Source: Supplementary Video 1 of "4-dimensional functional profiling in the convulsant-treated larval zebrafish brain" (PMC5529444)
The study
The authors image neural activity across the brain of living zebrafish larvae, 4 days post fertilisation, and compare untreated animals with animals given one of four convulsant drugs that act by different mechanisms (4-aminopyridine, pentylenetetrazole, pilocarpine, strychnine). Most data come from light sheet microscopy; wide-field fluorescence imaging was used for range finding.

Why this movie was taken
It is the wide-field example with no convulsant, for comparison with movies of drug-treated larvae. The larva is elavl3:GCaMP6s in an unpigmented Casper background: neurons throughout the brain express the cytosolic calcium sensor GCaMP6s, which brightens when calcium rises, an indirect report of neural activity. It is conscious but paralysed with tubocurarine and held in agarose. Filmed with a 10x objective on an inverted microscope under constant 490 nm light. Single panel; the colours appear to be a pseudo-colour intensity scale (blue low), but no key is given. Wide-field imaging does not separate depths. No clock or scale bar; frame interval not stated.

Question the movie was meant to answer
Without any convulsant, does GCaMP6s fluorescence in the larval brain change over time, and if so where and how?

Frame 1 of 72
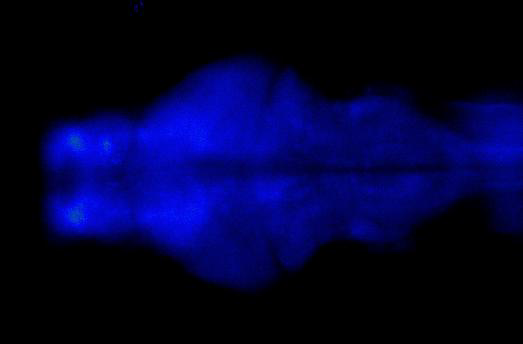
The larva's brain is at rest in the sense that no convulsant is acting on it, but its circuits are intact and the animal is conscious. From the nose back, the paired forebrain lobes lead to the broad optic tecta of the midbrain, then past a lateral notch to the cerebellum and the hindbrain, which narrows into the spinal cord. The dark midline probably marks the ventricle and a strip with few labelled neurons. When neurons fire, calcium enters mainly through voltage-gated channels and glutamate receptors, and GCaMP6s brightens, then decays over a second or more, so it reports smoothed population activity rather than single spikes. Tubocurarine blocks the neuromuscular junction, so activity can continue without movement.

GCaMP6s signal is low across most of the brain, with no brain-wide elevation. It is highest in small spots in both forebrain lobes, with a second spot on one side only, and moderate in the anterior midbrain; the hindbrain is dimmer. One frame cannot say whether these spots are active neurons or simply dense, strongly expressing tissue, since wide-field light sums all depths. The test is whether they, or other regions, rise and fall. Inhibition normally keeps such activity local and brief; the convulsants disturb the balance between excitation and inhibition.

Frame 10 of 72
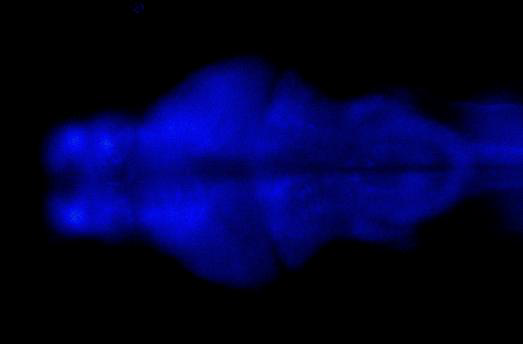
Small groups of forebrain neurons appear to be active on and off, each to its own rhythm, while the brain as a whole stays at a low baseline. GCaMP6s in the paired anterior spots starts high on both sides, then falls on one side before the other. The one-sided second spot dims and then outshines its neighbour, and the anterior spots partly recover and fade again. Static dense expression, a possibility raised earlier, cannot explain this alone; bleaching would not reverse, and a lamp change would affect all spots together. Local bursts of firing, ended by inhibition and calcium clearance, are the likelier cause, though the changes are small.

The midbrain signal sinks slightly, by less than a tenth. A patch beside the midline at the front of the cerebellum holds steady at almost twice the signal of its counterpart, an inequality present from the start that could be tonic activity or simply uneven expression or tilt. In the current frame the caudal hindbrain, including its rim, rises on both sides by about a sixth to a third while the other regions hardly change, so brief local activity is likelier than a focus shift alone. No activity spreads from one region to the next.

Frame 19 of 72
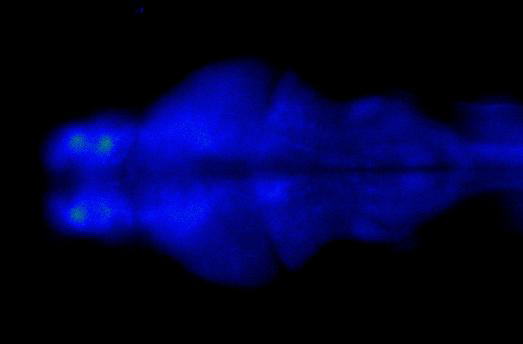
Forebrain neurons are becoming more active in brief, repeated episodes, now partly coordinated across the midline. GCaMP6s in the anterior pair of spots, perhaps in the olfactory bulbs, rises on both sides, drops and rises again; the one-sided second spot ends as bright as its neighbour, and a fainter counterpart appears opposite. This revises my "own rhythm" reading: the anterior pair probably shares input or is linked by commissural axons, while the second spots remain unequal.

The caudal hindbrain brightens broadly on both sides by about half and stays up for two frames, then is near baseline by the next, leaving a small pair of patches beside the midline and a weaker caudal rim. The forebrain spots are at a peak in the first of those frames and in their dip in the second, so lamp flicker alone is unlikely. A brief motor-related burst is possible, but paralysis hides any movement. The one-sided patch at the front of the cerebellum brightens during the burst, falls back while its counterpart across the midline lights up, then brightens again, a first hint that the two sides exchange activity. With the midbrain nearly steady, activity remains regional, as expected with inhibition intact.

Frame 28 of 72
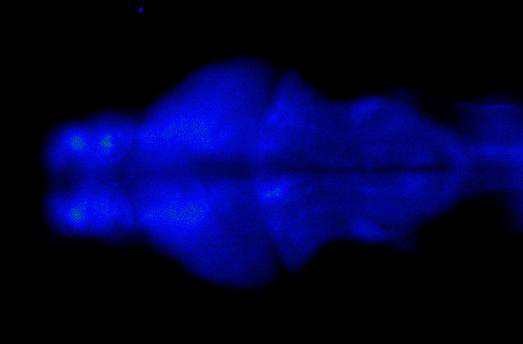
The caudal hindbrain fires a second brief burst, so the earlier one was a recurring pattern rather than a single event. GCaMP6s first rises weakly on both sides, falls, then climbs by about 40 per cent two frames later and is near baseline by the next; it does not spread forward. Since GCaMP6s decays over a second or more, successive frames are probably seconds apart. Hindbrain premotor neurons attempting a swim could produce this, though paralysis leaves no movement to confirm it.

The forebrain spots dim during the burst but not during the weaker rise before it, and dim again at the end with the hindbrain quiet, so the two are only loosely linked. During the burst, a patch of one lateral tectum also brightens briefly.

At the front of the cerebellum the favoured patch and its counterpart now take turns: the counterpart brightens on three occasions, mostly as the favoured patch falls, and each time the favoured patch comes back. A focus shift would hardly move two such close sites in opposite directions. Signal along the rest of that front also strengthens on both sides. Baseline has crept up nearly everywhere in the brain, to about a fifth above its low near frame 10, but not in the trunk; slow arousal, perhaps by the light, or a slow tilt could cause this.

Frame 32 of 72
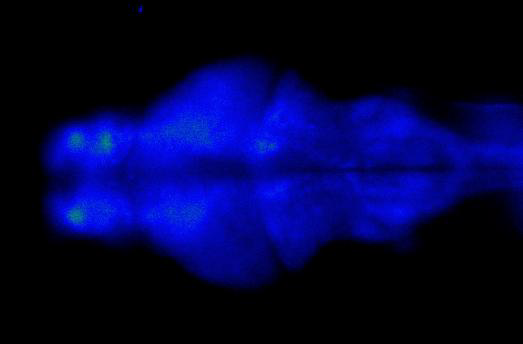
Neurons beside the midline at the front of the cerebellum switch their activity from side to side twice, the second time just as the caudal hindbrain fires a third burst. GCaMP6s in the favoured patch dips while its counterpart rises, then flares as the counterpart falls, and drops again in the current frame while the counterpart lights up most strongly so far. With the earlier exchanges, this makes opposing activity a repeated pattern rather than one switch, although the timing is not regular. Reciprocal inhibition across the midline could produce it. In other larvae, hindbrain groups in rhombomeres 2 and 3 that bias turns left or right are active in antiphase and may inhibit each other (PMC4841782), but the cells cannot be identified at this depth resolution.

The caudal hindbrain brightens on both sides within one frame, again compatible with an attempted swim. This time the forebrain spots stay bright, another sign that hindbrain bursts need not accompany forebrain quieting. The anterior midbrain fluctuates only modestly, the compact lateral hindbrain patches dip slightly, and no brain-wide surge follows.

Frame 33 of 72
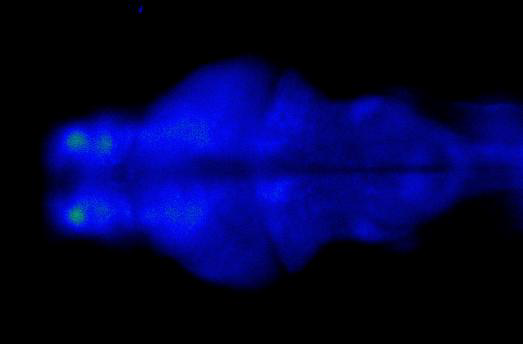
The caudal hindbrain's third burst ends, and the neurons at the front of the cerebellum hand activity back across the midline. GCaMP6s in the patch that had just lit up falls close to its surroundings, while the originally favoured patch opposite brightens slightly and is again the stronger of the two. This return continues the exchange seen over the preceding frames and keeps reciprocal inhibition plausible, but the gain on the favoured side is small, and the other patch may simply have fired briefly with the burst.

The hindbrain signal drops on both sides within one frame, so firing probably stopped promptly and calcium was cleared. A compact lateral patch on each side stays lit or strengthens slightly; these neurons seem not to follow this burst, and could be a separate nucleus or ganglion.

The anterior forebrain spots rise slightly on both sides while the one-sided second spot dims, so neighbouring forebrain groups still vary separately. The burst recruits no wider activity.

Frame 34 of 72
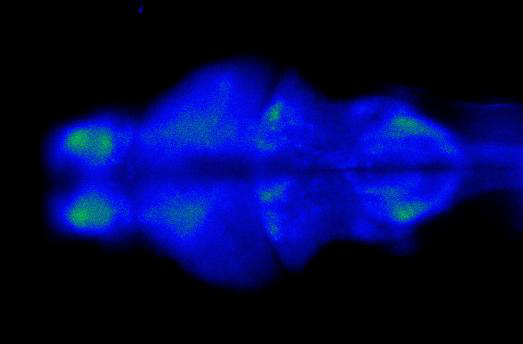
Activity now rises in the forebrain, midbrain, cerebellum and hindbrain together, the widest event so far in this untreated brain. GCaMP6s climbs most in the caudal hindbrain, where both sides light up in lateral, rearward-curving bands about three times brighter than a frame ago and stronger than in earlier bursts. The anterior and second forebrain spots nearly merge on each side, the anterior midbrain brightens, and a streak appears in one lateral tectum. The mid-hindbrain gains a third or more, the compact lateral patches about a quarter and the spinal cord slightly less, so the compact patches can be recruited after all. A lamp change cannot account for this, because the gain ranges from about a tenth in the anterior forebrain and midbrain to threefold in the bands.

Neurons along the front of the cerebellum become active on both sides at once, from midline to lateral edge, which limits my reciprocal-inhibition reading: these groups can also be driven together. Shared arousal or a strong attempted swim, with motor and sensory signals reaching the cerebellum, could explain this; the blue light itself may be a stimulus. One frame interval cannot show which region led. Coordinated activity alone is therefore not evidence of a seizure.

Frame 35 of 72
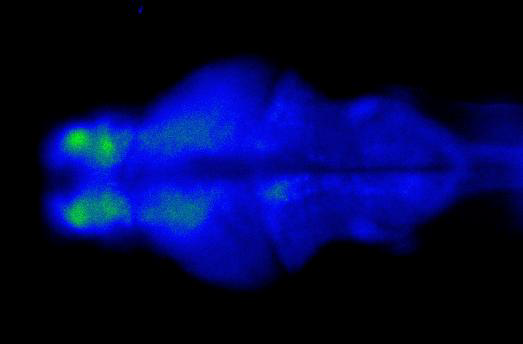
The wide event splits: caudal hindbrain neurons stop firing while the forebrain becomes more active. GCaMP6s in the rearward-curving hindbrain bands falls to near baseline on both sides within one frame, as after earlier bursts, so even this stronger burst ended promptly. Inhibition or the end of a brief motor drive could do this, with calcium then cleared. The forebrain spots brighten on both sides, especially the anterior one on one side, and signal extends toward the back of each lobe. Because GCaMP6s decays slowly, this further rise needs continued firing, not just a lingering signal. The anterior midbrain rises a little further, but the streak in the lateral tectum is gone.

Along the front of the cerebellum, activity fades except in one patch beside the midline, and a faint strip of hindbrain on that same side is brighter than its counterpart. Lateralised drive along one side may be returning, though the difference is small. The compact lateral patches, which had brightened with the event, fade only slightly, so their activity or calcium outlasts the hindbrain burst.

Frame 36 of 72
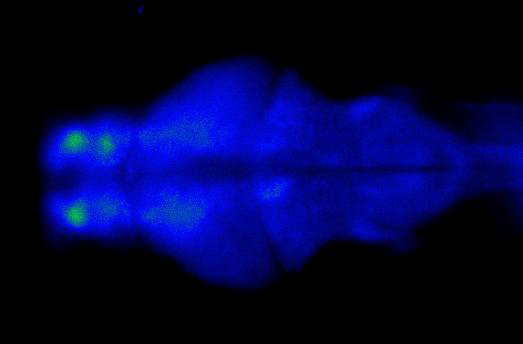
Forebrain and anterior midbrain neurons now quiet down together, about one frame interval after the caudal hindbrain stopped. GCaMP6s falls on both sides, most clearly in the second forebrain spots and the tissue behind them, so the merged signal in each lobe separates again into discrete spots and the second pair returns to its familiar inequality. Loss of a shared input, local inhibition or fatigue of the firing cells could each cause this, with pumps then clearing calcium. Most other parts, including the compact lateral patches and even the trunk, also lose about a tenth, so a frame-wide dimming may contribute; the larger loss in the second spots, up to a fifth, is more likely neural. The anterior spots remain above their level before the event, so the forebrain has not fully settled, but the widest activity so far lasted only a few frames.

The favoured patch at the front of the cerebellum dims by about as much as its surroundings and remains stronger than its counterpart. The same-sided hindbrain strip has faded to the level of its counterpart, which weakens my suggestion of lateralised drive along that side.

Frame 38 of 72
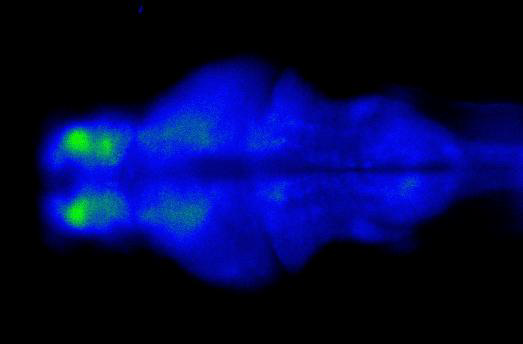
Forebrain, midbrain and caudal hindbrain neurons become active together again after only a brief lull, so the earlier wide event was not a one-off. GCaMP6s rises first in the second forebrain spots and anterior midbrain, with a faint rise beside the midline in the caudal hindbrain. One frame later the anterior forebrain spots brighten sharply on both sides and the caudal hindbrain lights up broadly. This order might suggest that the forebrain leads, but the early hindbrain rise and coarse sampling leave a shared arousal input equally possible.

The hindbrain burst differs from the last: it is diffuse rather than banded, with a small focus beside the midline on one side, so a different mix of neurons is probably recruited. That focus is on the side of the favoured cerebellar patch, yet the patch gains only slightly while signal also spreads through the cerebellum opposite, so this is drive to both sides rather than to one. The compact lateral patches barely change, so a lamp change is unlikely.

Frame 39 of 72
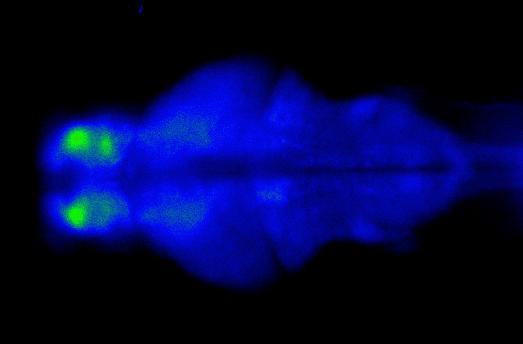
Caudal hindbrain neurons again stop firing within one frame, while the forebrain stays active: the second wide event is breaking up in the same order as the first. GCaMP6s falls on both sides of the caudal hindbrain, leaving only a weak remnant of the one-sided focus and a faint caudal rim. The anterior forebrain spots hold their highest level so far on both sides, and the anterior midbrain dims modestly. Hindbrain activity is therefore repeatedly brief, as expected of a motor-like burst, while forebrain neurons probably have a longer-lasting drive or recurrent excitation of their own.

At the front of the cerebellum, activity beside the midline opposite the favoured patch fades, while the patch itself dims only slightly and is clearly the stronger side again. Both sides fall together this time, so the end of a burst need not bring an exchange across the midline; the favoured side may simply keep a drive of its own. The trunk behind the hindbrain loses about a quarter of its signal, so a slight displacement there, perhaps a weak residual twitch, is possible. The compact lateral patches persist, again outlasting the burst.

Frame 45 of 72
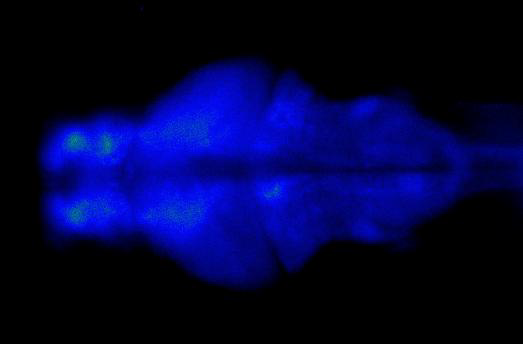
Forebrain neurons wind down gradually as the second wide event ends, while the caudal hindbrain produces no clear burst. GCaMP6s falls in the anterior forebrain spots on both sides over six frames, steeply at first and then more slowly, and the second spots fade too. If frames are seconds apart, as inferred earlier, this outlasts sensor decay, so firing probably tapers rather than stopping at once, unlike in the hindbrain. Bleaching might add a little, but the anterior midbrain rises and falls twice meanwhile, so it keeps some activity of its own.

At the front of the cerebellum, the favoured patch flares twice; then its counterpart across the midline lights up as it dims, and in the current frame the favoured side leads again. This swap happens without a visible caudal hindbrain burst, so it does not depend on one, which strengthens reciprocal inhibition, though a regular rhythm is still not shown.

Both compact lateral patches flare together for a single frame, by more than a third, as one lateral tectum and the favoured cerebellar patch also brighten. They gained more here than in the first wide event although the caudal hindbrain hardly rose, so these paired neurons are active and have a source of drive separate from the hindbrain bursts.

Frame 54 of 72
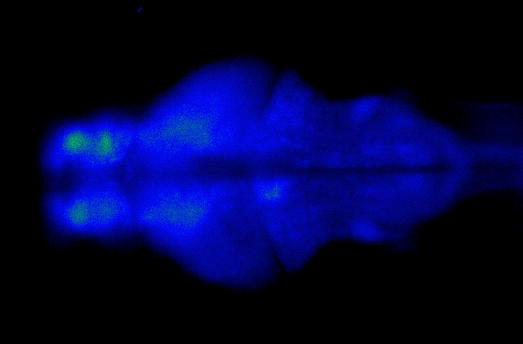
Neurons in the favoured patch at the front of the cerebellum fire another strong episode, while the caudal hindbrain produces no burst. GCaMP6s there climbs and holds for about two frames, drops sharply, then partly recovers, dims and recovers again. Its counterpart across the midline mirrors this at much smaller size: it is lowest while the patch is high, brightens as the patch falls, and dips at each recovery, including the current frame. This fits reciprocal inhibition with one side dominant, although an input that favours each side in turn would look the same. The frame-to-frame changes show no regular rhythm.

The forebrain's wind-down reverses: the anterior spots brighten at once on both sides, then by the current frame the side opposite the favoured patch is stronger. This recovery argues against bleaching as the main cause of the earlier decline. The anterior midbrain also rises, first mainly on the favoured patch's side, then more evenly.

Weak signal appears beside the hindbrain midline opposite the patch, too small to call a burst. Activity remains regional.

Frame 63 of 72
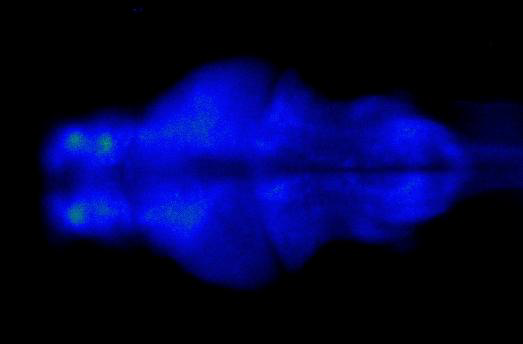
Neurons down one side of the brain become active together, and then the caudal hindbrain bursts on both sides after a long quiet spell. GCaMP6s in the favoured patch at the front of the cerebellum rises, fades and rises again, each time with the anterior midbrain and a thin hindbrain strip beside the midline on the same side. This repeated pairing revives the lateralised drive I had set aside when the strip faded. In other larval zebrafish work, one-sided hindbrain activity biases turning, but these cells cannot be identified here. The forebrain spots are dimmer while that side is active and brighter between episodes, perhaps two alternating network states.

By the current frame the patch has dimmed, its counterpart and the cerebellum opposite rise slightly, and the caudal hindbrain lights up broadly, compatible with another attempted swim. The forebrain shows no matching surge, so the hindbrain can again burst alone. The compact lateral patches dim, though a slight focus shift may contribute.

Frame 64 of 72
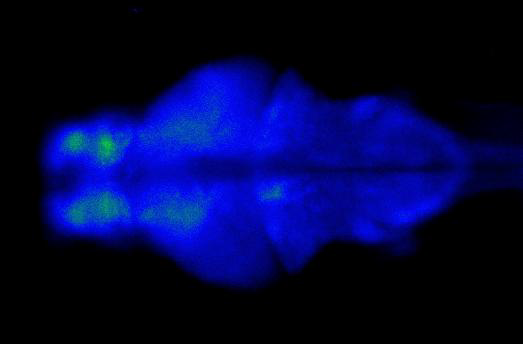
Forebrain and midbrain neurons become more active just as most of the caudal hindbrain falls quiet, so the latest burst did not stay as isolated as I had said. GCaMP6s rises on both sides in the second forebrain spots, which now rival or exceed the anterior pair, and in the anterior midbrain. Hindbrain activity could feed forward to these regions, but slower recruitment by a shared arousal input would look the same.

The hindbrain burst ends unevenly: signal collapses near the midline and opposite the favoured cerebellar patch, but a lateral, rearward-curving band on the patch's own side strengthens. Different neurons are therefore probably firing there, consistent with a one-sided motor drive. The favoured patch brightens too, now together with the forebrain, which weakens the idea of two alternating network states. The compact lateral patches recover on both sides; refocusing may add to this, but cannot easily explain these opposing regional changes.

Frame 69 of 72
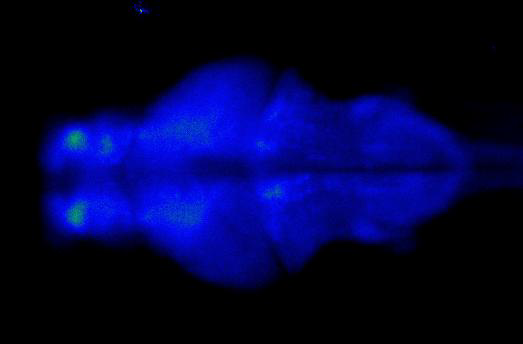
Caudal hindbrain neurons on the favoured patch's side stop firing within one frame, so even this one-sided activity was brief, while forebrain activity lasts longer and shifts toward the front. GCaMP6s in the second forebrain spots falls, sooner on the favoured patch's side, as the anterior spots climb on both sides, dip together, recover and fade again. Their shared timing again suggests a common input or commissural coupling.

The thin hindbrain strip beside the midline on the favoured patch's side brightens twice, each time as the forebrain dims. This gives back some support to two alternating network states, although the patch itself can also be bright with the forebrain, so the strip tracks the exchange better than the patch does.

In the current frame a small focus lights up across the midline while the favoured patch is also bright, again showing that mutual inhibition is not obligatory. The caudal hindbrain rises modestly, mainly in the lateral band opposite the favoured side, less than in the earlier bursts, and nothing builds toward a brain-wide surge.

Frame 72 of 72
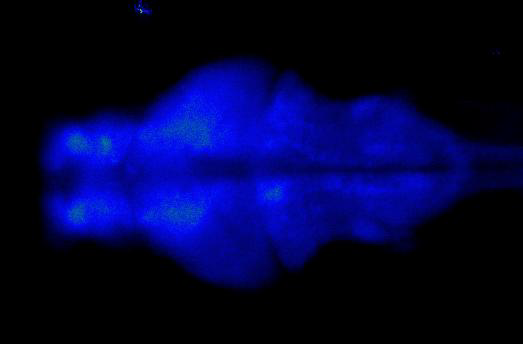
Neurons along the favoured side are active once more as the forebrain quiets, so the movie ends in a pattern seen several times before. GCaMP6s in the anterior forebrain spots stays high at first, then falls on both sides and remains low, while the one-sided second spot briefly matches its neighbour. The hindbrain strip beside the midline on the favoured side stays raised throughout and is brightest in the current frame, when the favoured cerebellar patch flares with it; the anterior midbrain hardly changes. The strip was already active before the forebrain fell, so the order does not show which influences the other; a shared change of network state fits as well, though sampling is coarse.

The small focus across the midline stays lit while the favoured patch fades, then dims as the patch flares, once more the opposing pattern expected of reciprocal inhibition. No caudal hindbrain burst occurs.

Without convulsant, then, activity does change over time: regional, often lateralised episodes and brief hindbrain bursts, with occasional wider events that end within a few frames. None grew into a sustained brain-wide surge, which is the baseline for judging drug-treated larvae.

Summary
In this conscious, paralysed larva, regional circuits fire intermittently on a low baseline. Firing admits calcium, which GCaMP6s reports slowly; inhibition and calcium clearance probably end each episode. With no known frame interval, times are frame numbers.

Forebrain neurons wax and wane throughout, closely together across the midline, as shared input or commissural coupling would produce. They were dim near frame 10, peaked at frames 38 and 39, tapered to frame 45, recovered at frame 46, rose again at frames 64 to 68 and were low at frame 72. Caudal hindbrain neurons instead fired brief bursts, mostly on both sides (frames 15 to 16, 22, 32, 34, 38 and 63), with weaker rises at 10, 20 and 69, compatible with attempted swims that paralysis hides. Bursts at frames 34 and 38 joined wider events including forebrain and midbrain; the hindbrain fell quiet within a frame, the forebrain later. At the front of the cerebellum, one patch beside the midline was favoured throughout, but its counterpart repeatedly rose as it fell. Late in the movie, the patch often brightened with a same-sided hindbrain strip.

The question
Yes: without convulsant, GCaMP6s fluorescence changes over time, mainly in the forebrain spots, anterior midbrain, front of the cerebellum and caudal hindbrain. The movie shows this clearly. Frames 32 to 36 are the best evidence: cerebellar activity switches sides, hindbrain bursts come and go, and the forebrain rises and falls. At frame 34 the gain ranges from about a tenth in the anterior midbrain to threefold in the caudal hindbrain, which lamp flicker cannot produce. The forebrain recovery at frame 46 cannot be bleaching. No sustained brain-wide surge appears, unlike the paper's 4-aminopyridine movie, where the mean brain signal roughly doubles and stays up.

How and why are answered only partly. Depths are summed and frame timing is unknown. Baseline across the brain also creeps up by about a third between frames 10 and 40 while the trunk loses most of its signal, partly in steps just after the bursts at 38 and 63; slow arousal, tilt or slight displacement could each contribute. One larva cannot define normal variation or a drug effect.

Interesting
First, the two patches at the front of the cerebellum exchange activity: between frames 16 and 33 they move in opposite directions at most frame steps, and over the whole movie they are anticorrelated once frame-wide changes are removed (r about -0.4 to -0.5). There is no regular rhythm. This could reflect circuits that bias turning, which are antiphasic in other larvae (PMC4841782). I am fairly sure of the asymmetry and the opposition, but not of reciprocal inhibition, since both sides also rose together at frame 34. Light sheet imaging with fictive-swim recording, then silencing one side, would test it.

Second, forebrain activity outlasts hindbrain activity in the wider events (frames 34 to 36 and 38 to 45). Recurrent excitation or a lasting arousal input could explain this. I am fairly sure of the order of ending, but unsure of the cause. Faster imaging while blocking neuromodulator receptors would help.

Third, from frame 45 on, signal in the second forebrain spots falls when the one-sided hindbrain strip is brighter than its mirror site (r about -0.6 to -0.7), possibly reflecting alternating network states. Earlier frames show no such link, and the comparison was chosen after seeing the movie, so my confidence is moderate at best. Long recordings with cross-correlation, repeated under dimmer or non-visible excitation to check for light responses, would test it.

